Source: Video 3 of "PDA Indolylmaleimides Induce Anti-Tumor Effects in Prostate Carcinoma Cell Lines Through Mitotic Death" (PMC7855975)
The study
The authors compare how two synthetic indolylmaleimide compounds, PDA-66 and PDA-377, affect two human prostate carcinoma cell lines (PC-3 and LNCaP) and one canine line (CT1258) in culture.

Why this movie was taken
It belongs to a live-imaging series in which each cell line is filmed with solvent (DMSO) or with a PDA compound. This file is most probably human PC-3 cells with 10 µM PDA-66. The cell line and dose are inferred from the file order and the text, and the supplement's own numbering differs (its Movie 3 is PC-3 with 0.5 µM PDA-66), so they are not certain. Cells were seeded in a 96-well plate (10,000 per well) and the compound was added after 24 h. Single greyscale panel; no fluorescent marker is described. The printed clock (days:hours:minutes:seconds) runs from 0 to 3 days (72 h). The file has 361 frames, about 12 min apart if evenly spaced; the text says one image every 15 min. Scale bar 250 µm.

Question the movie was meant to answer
How do the shape, number and behaviour of the cells, including any divisions, change or not change over 72 h in this condition?

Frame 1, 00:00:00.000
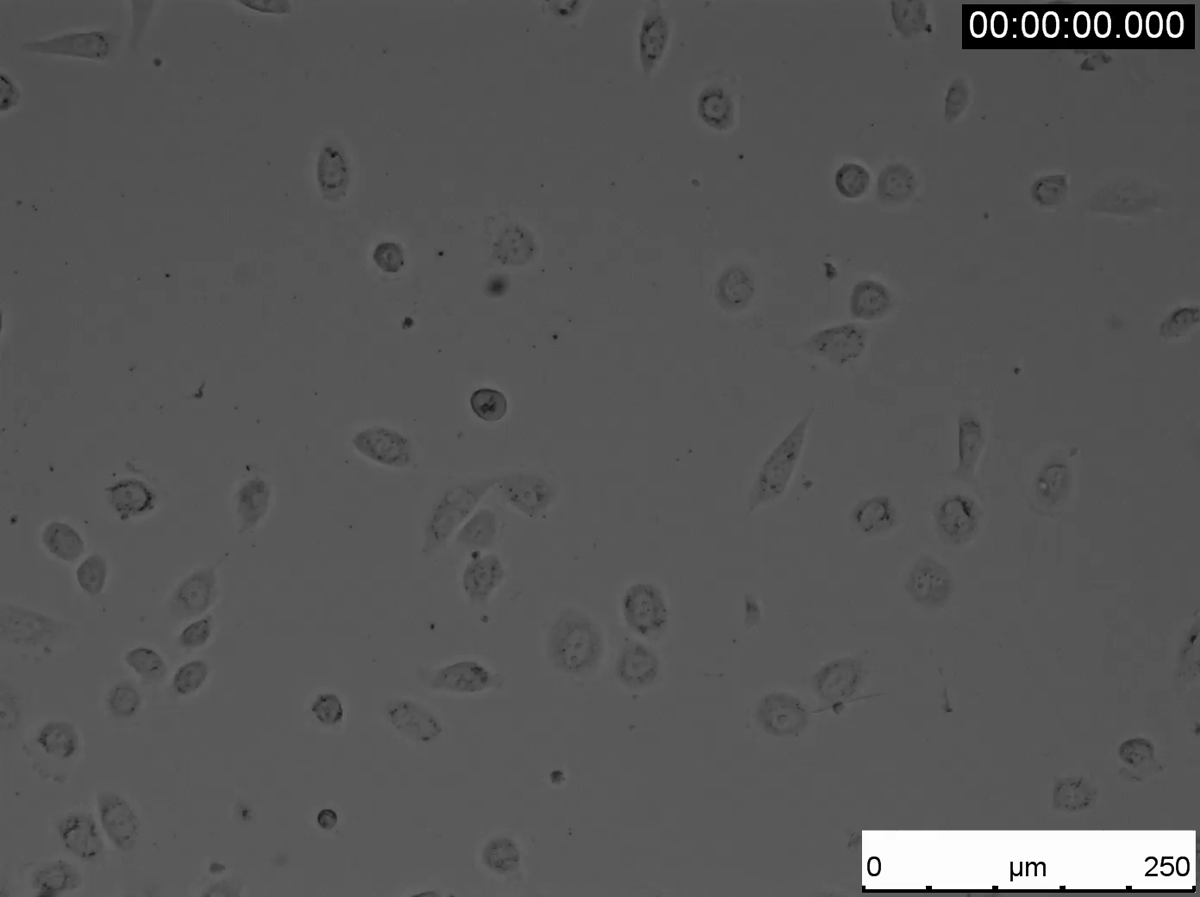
These are most probably PC-3 cells, a human prostate carcinoma line that grows attached to plastic. Each cell spreads through adhesions and actin, while microtubules help shape it and support polarity and transport. To divide, an adherent cell normally loosens its grip, rounds up and rebuilds its microtubules into a spindle. Once all chromosomes are attached, the spindle checkpoint releases anaphase, and the two daughters flatten again. Indolylmaleimides were designed as GSK-3 inhibitors, but PDA-66 itself is reported to depolymerise tubulin in vitro and did not significantly inhibit GSK-3 protein in leukaemia cells (PMC5085236). A failing spindle is therefore the first thing to look for, alongside changes in shape, movement and survival.

For now the culture looks viable and sparse, with about 55 mostly separate cells and ample free surface for growth. Most are in interphase and attached, and several show a nucleus with nucleoli. Only about a fifth are more than twice as long as wide, against about 60% in a companion film of the series whose cells proliferate normally, probably the solvent control; shape may already be changing at time zero. About ten cells are round and compact. One of these, just above the small cluster of spread cells, has a sharp rim and a dense central mass, probably condensed chromosomes in mitosis. The other round cells could be dividing, poorly attached or dying; one frame cannot separate these.

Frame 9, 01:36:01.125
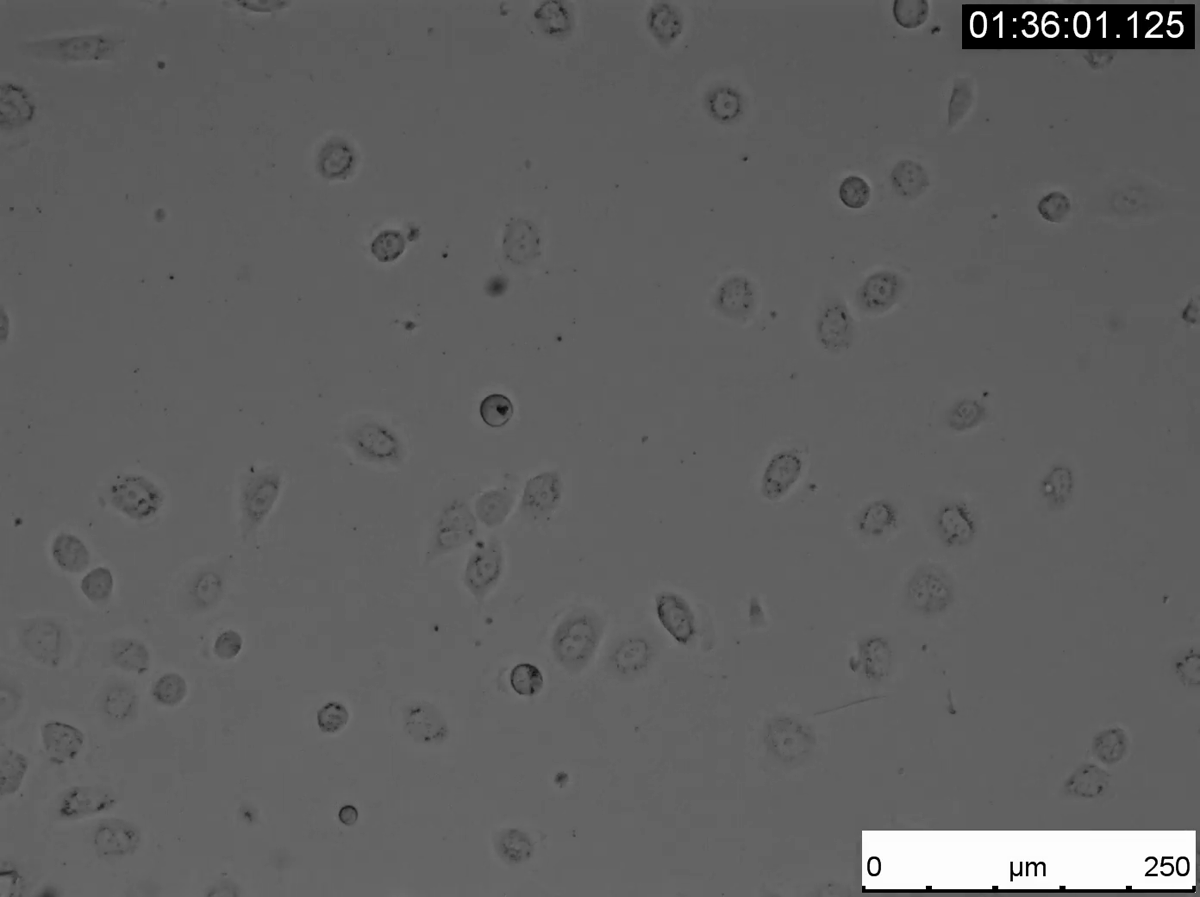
Many cells are pulling in their protrusions while staying attached and motile. Right of centre, the long spindle cell draws in both tails, mostly within the first 48 min, and ends as a short oval; the tapered cell to its upper right does the same. Across the field, cells more than twice as long as wide fall from about 20% to 9%, while about half stay elongated in the companion film that proliferates normally. Losing a polarised shape so early probably reflects actomyosin contraction outweighing microtubule-supported extension. Disturbed microtubules would do this, since they release GEF-H1, which activates the Rho/ROCK pathway in other cells (PMC5543036), but kinase inhibition could too.

Below the small cluster, one spread cell rounds, elongates again, travels a net distance of roughly 40 µm and re-rounds, all within 96 min, so rounding here need not mean mitosis.

The suspected mitotic cell stays undivided. Its dense material gathers into a compact off-centre clump, with no clear metaphase plate or anaphase. Failed chromosome alignment with checkpoint arrest fits, but so does chromatin collapse in a dying cell, which makes the earlier mitotic reading less secure. No completed division is evident.

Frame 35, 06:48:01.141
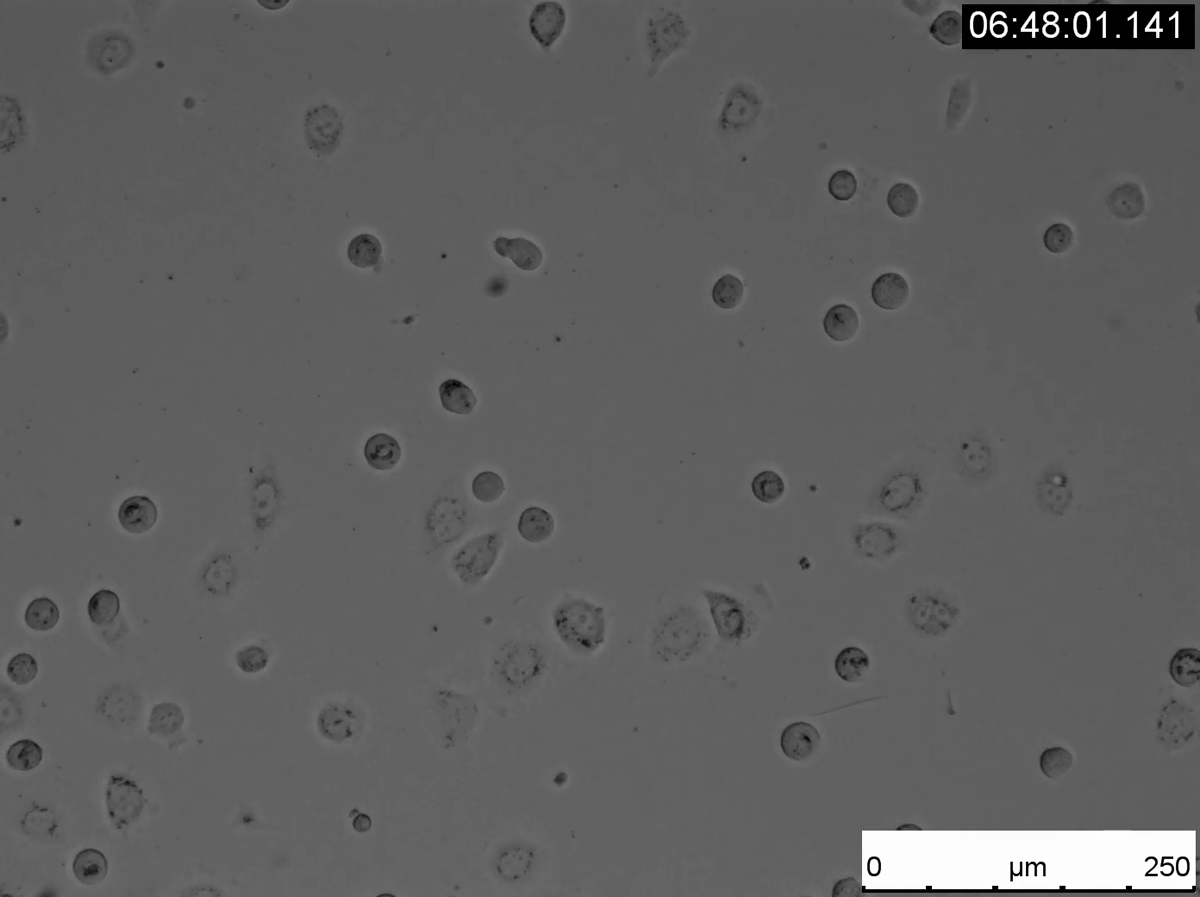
Cells are rounding one after another and staying round, so rounded cells rise from roughly ten to about 27 of some 55, with no completed division evident. The oval cell right of centre is round by about 03:24 and still single 3.4 h later; in the companion film that proliferates normally, rounded cells usually split within about an hour. Several rounded cells hold dark, clumped material, which fits condensed chromosomes held by the spindle checkpoint.

Arrest alone would probably not build up this fast, since with a roughly daily cycle only about a fifth of cells should enter mitosis in 5 h, and here about 30% round up. Some are probably interphase cells contracting and losing adhesion: the pale round cell in the small cluster shows no chromatin clump, and the cell below the cluster re-spreads as one cell. Another, above the cluster, rounds and then pushes out a lopsided lobe, more like a cortical bleb than a cleavage furrow.

The first suspected mitotic cell remains single, but its clump rearranges as it changes shape, weakening the chromatin-collapse reading.

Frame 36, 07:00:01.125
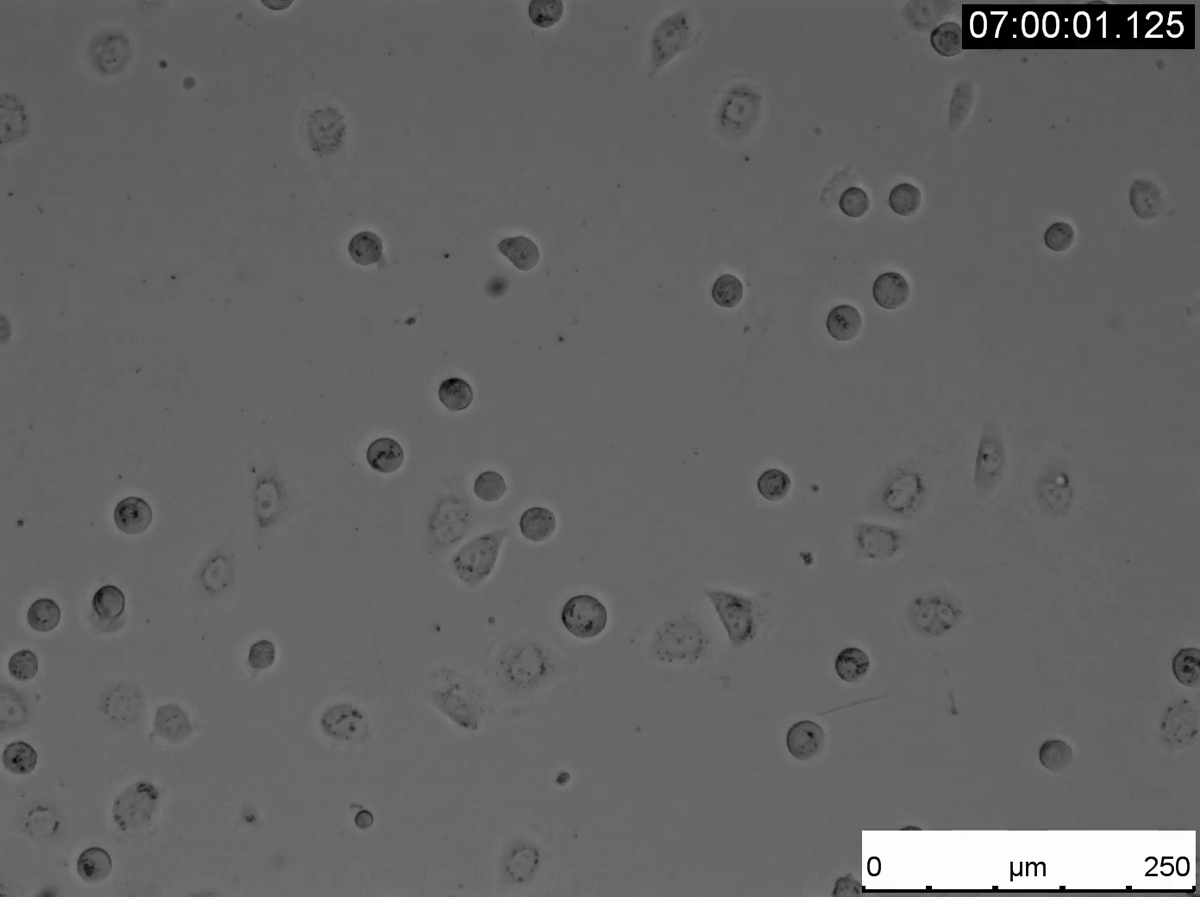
Rounding continues, but the more spread cells still change shape in both directions. Between the small cluster and the triangular cell, a large spread cell with two visible nucleoli becomes a sharp-edged sphere within 12 min. Its nuclear outline is lost and dark granules are scattered inside. That speed fits mitotic entry, when cortical myosin tightens and adhesions loosen, but abrupt interphase contraction remains possible without a chromatin marker.

The lobed cell above the cluster has almost resorbed its lobe without dividing, which supports a bleb over a furrow. At far right, a pale spread cell draws out into a spindle, and a round cell at upper right has a thin sheet beside it, probably a new protrusion. Some cells therefore still polarise, arguing against a uniform, irreversible microtubule collapse.

The older clumped round cells stay single. In the one above and left of the cluster, the dark ring becomes an irregular band, with no clear plate or anaphase.

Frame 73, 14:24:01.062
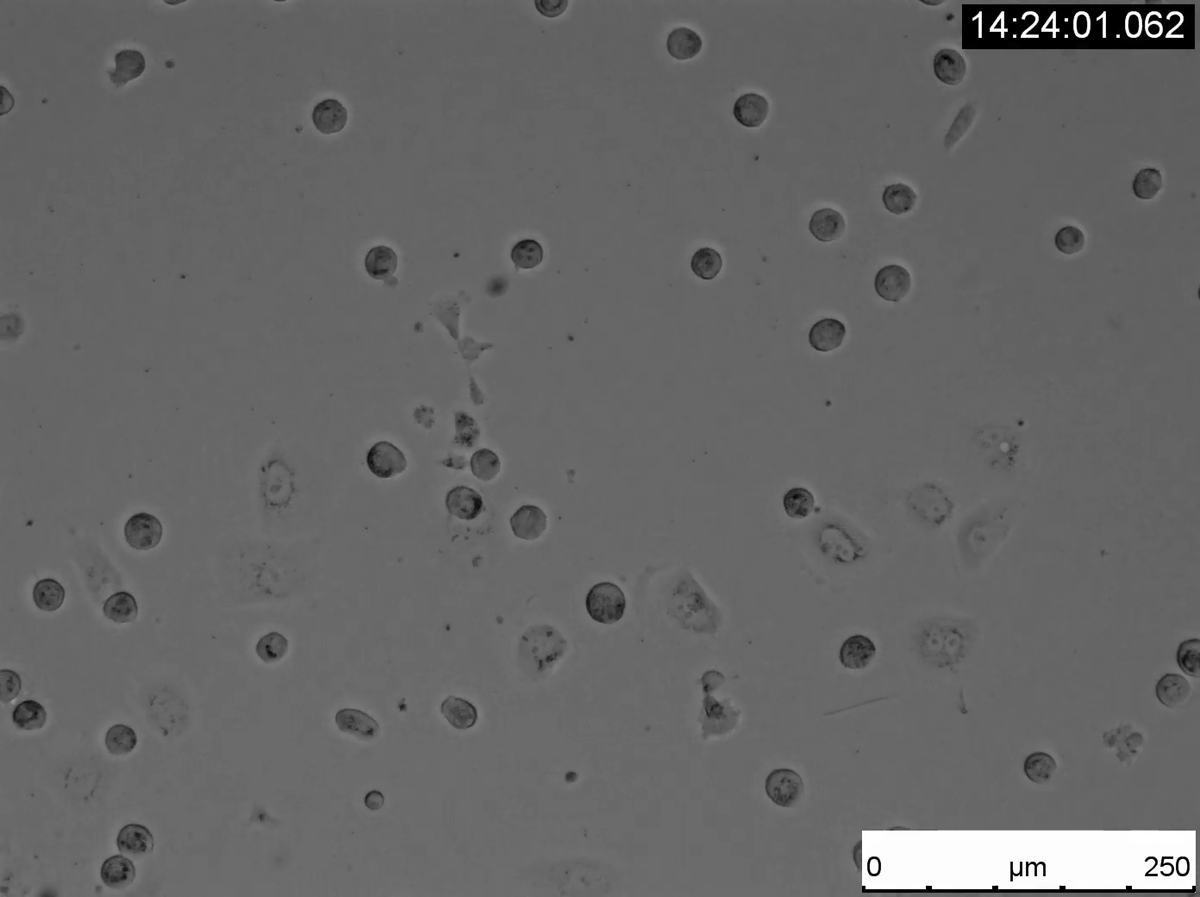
Rounding now dominates, with about 35 of roughly 50 cells round or nearly so, and some round cells have moved on to breaking apart. The clumped cell directly above the cluster, probably the first mitotic suspect, stays single and round through 12:00, then bursts within 12 min into a bunch of about ten small round lobes. From 12:24 the outer lobes flatten, and by 14:24 some are thin, tapering pieces, while most dark material remains in one or two. An outburst this sudden resembles apoptotic blebbing, but apoptotic bodies usually stay rounded; re-spreading fits abrupt mitotic exit, with a violently contracting cortex and abnormal cleavage.

A flat cell beside the triangular cell rounds by about 09:24, moves below it, turns irregular by 11:48 and is lobed by 13:00, about 3.5 h after rounding, so very long arrest cannot explain every breakup.

The large sphere that formed at 07:00 is still single 7.4 h later, despite a transient bulge, strengthening the case for prolonged mitotic arrest. The triangular cell instead flattens again, so responses remain uneven, perhaps reflecting cell-cycle position. I see no clear division into two equal daughters.

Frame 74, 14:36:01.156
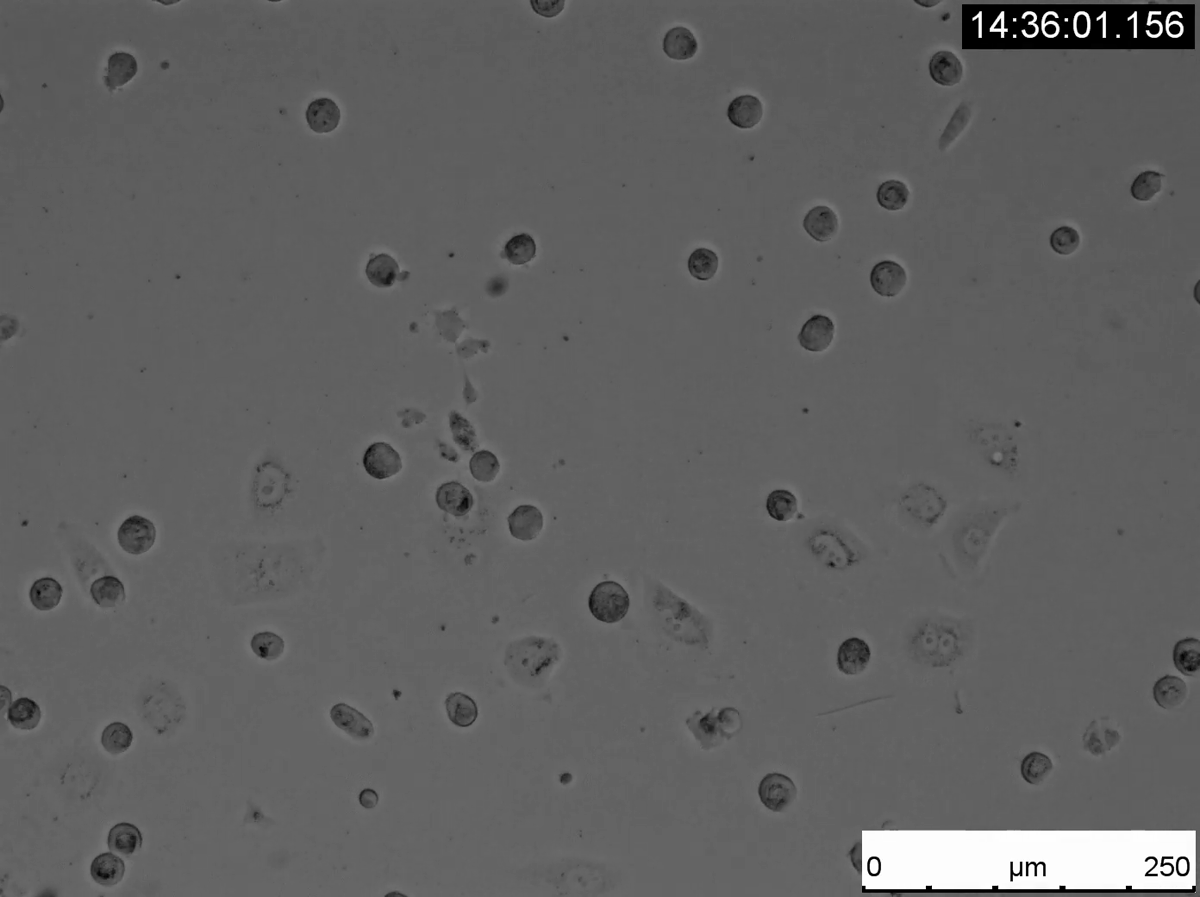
The cells that broke apart still have working cortex and adhesion, so at this stage they are not just inert debris. Above the small cluster, the dark fragment stretches from a ragged wedge into a spindle in 12 min, and the knobbly piece beside it flattens. This favours live fragments re-spreading after abnormal mitotic exit, though it doesn't prove they will survive: even pieces without a nucleus can crawl in other systems.

Lobing is also fluid. At lower right, the clover-shaped cell gathers its several lobes into two touching, unequal bodies, as expected if actomyosin is reshaping still-connected parts rather than completing an orderly cytokinesis. In the cell below the triangular cell, the upper lobe shifts to the side and swells into a pale sphere, while most dark material stays in the flattened part. That uneven partition looks more like a large bleb than a daughter cell, and could precede death.

The triangular cell lengthens and the granular spread cell to its left extends a thin sheet, so some attached cells still protrude. The large sphere and most other round cells remain single.

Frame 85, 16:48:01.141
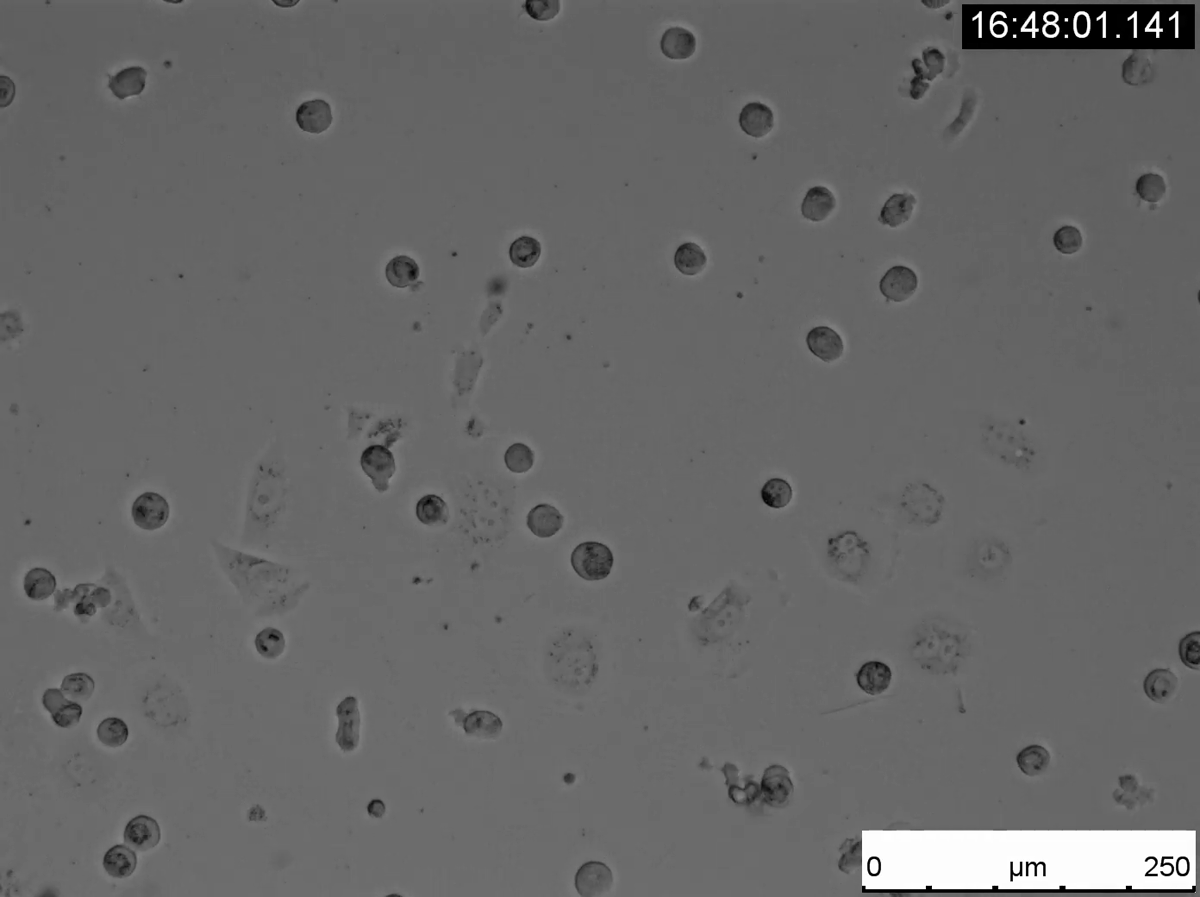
More of the long-rounded cells are leaving that state by breaking up, and I still see no clear division into two equal daughters. At the far left, the round cell beside the pale spread cell stays whole until 16:00 and is a cluster of unequal lobes by 16:24. The top-right sphere follows by 16:48. Such abrupt breakup fits abnormal mitotic exit or apoptosis; the lobes alone cannot separate them.

Mitotic-like rounding also continues: a flat cell at the bottom margin rounds by about 15:24 and stays single, while the large sphere has now persisted 9.8 h.

The broken cell below the triangular cell cycles between ragged spreading and compaction, ending as small, ring-like bodies; it is still actively contracting, so recovery and death both remain open. Fragments above the cluster still elongate and move.

Spread cells still polarise unevenly. The granular one flattens into a speckled disc. It has stayed flat for hours and its specks look like the dark granules that surrounded the nuclei of flat cells from the start, so vesicles or lipid droplets are likelier than micronuclei.

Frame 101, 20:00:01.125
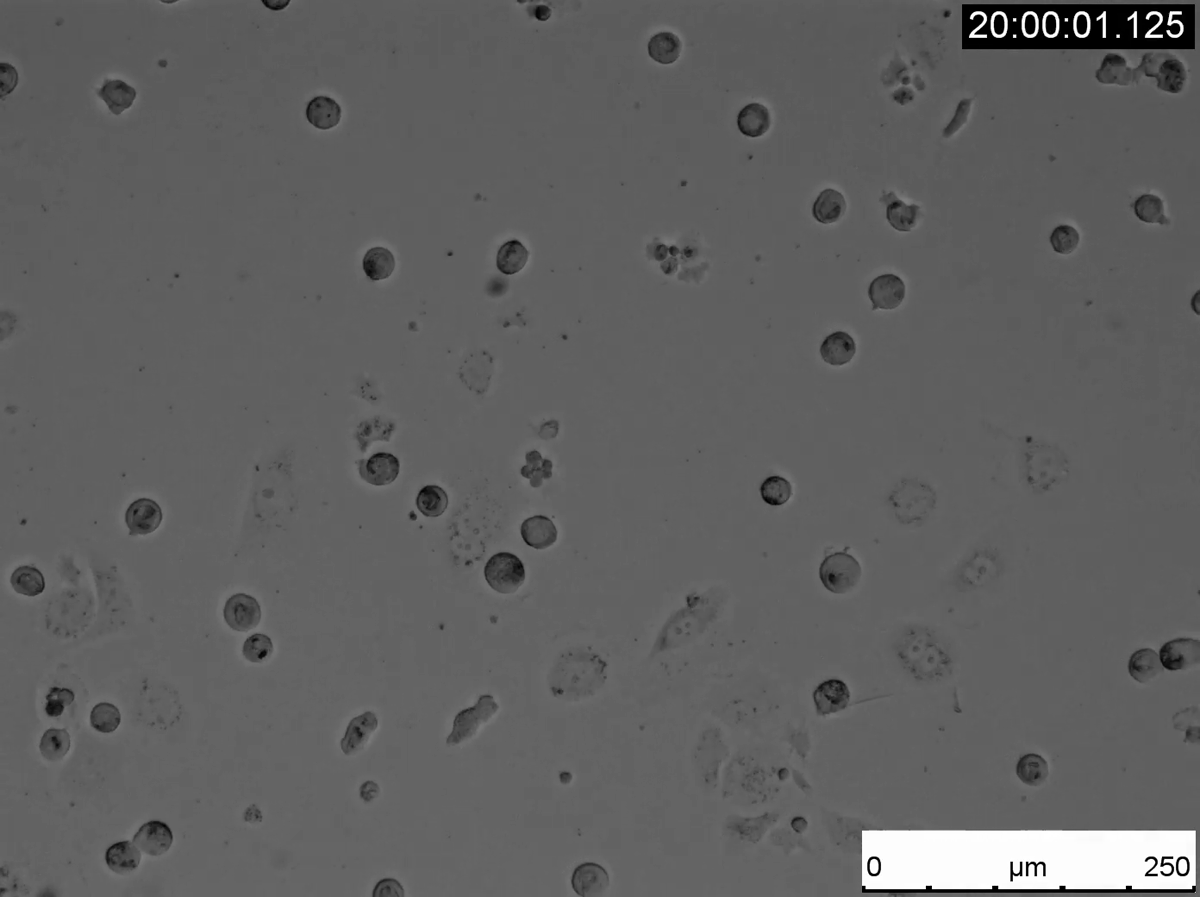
Breakup of the long-rounded cells now looks more like a faulty exit from mitosis than simple death, because the pieces re-adhere. Below the triangular cell, the ring-like bodies and their rounded neighbour compact by 17:24, then from 17:36 burst and flatten into several thin, unequal pieces with small round remnants. The cell that broke up at far left also flattens beside the pale spread cell. Slippage past the spindle checkpoint would restore adhesion this way, with disordered cleavage and probably uneven chromosome content, though survival is unproven.

Breakup is still asynchronous. A round cell in the upper middle starts lobing at 18:36 and is in fragments by 19:00, one edge already flattening, and the upper sphere in the column with the large sphere becomes a multi-lobed clover by 20:00. Either could still die.

Spread cells continue to enter the rounded state: a wedge-shaped one at left and a granular one right of the triangular cell both round by about 18:30 and remain single. The large sphere shifts sideways, loosely attached, but is still undivided after 13 h. I see no clear equal division.

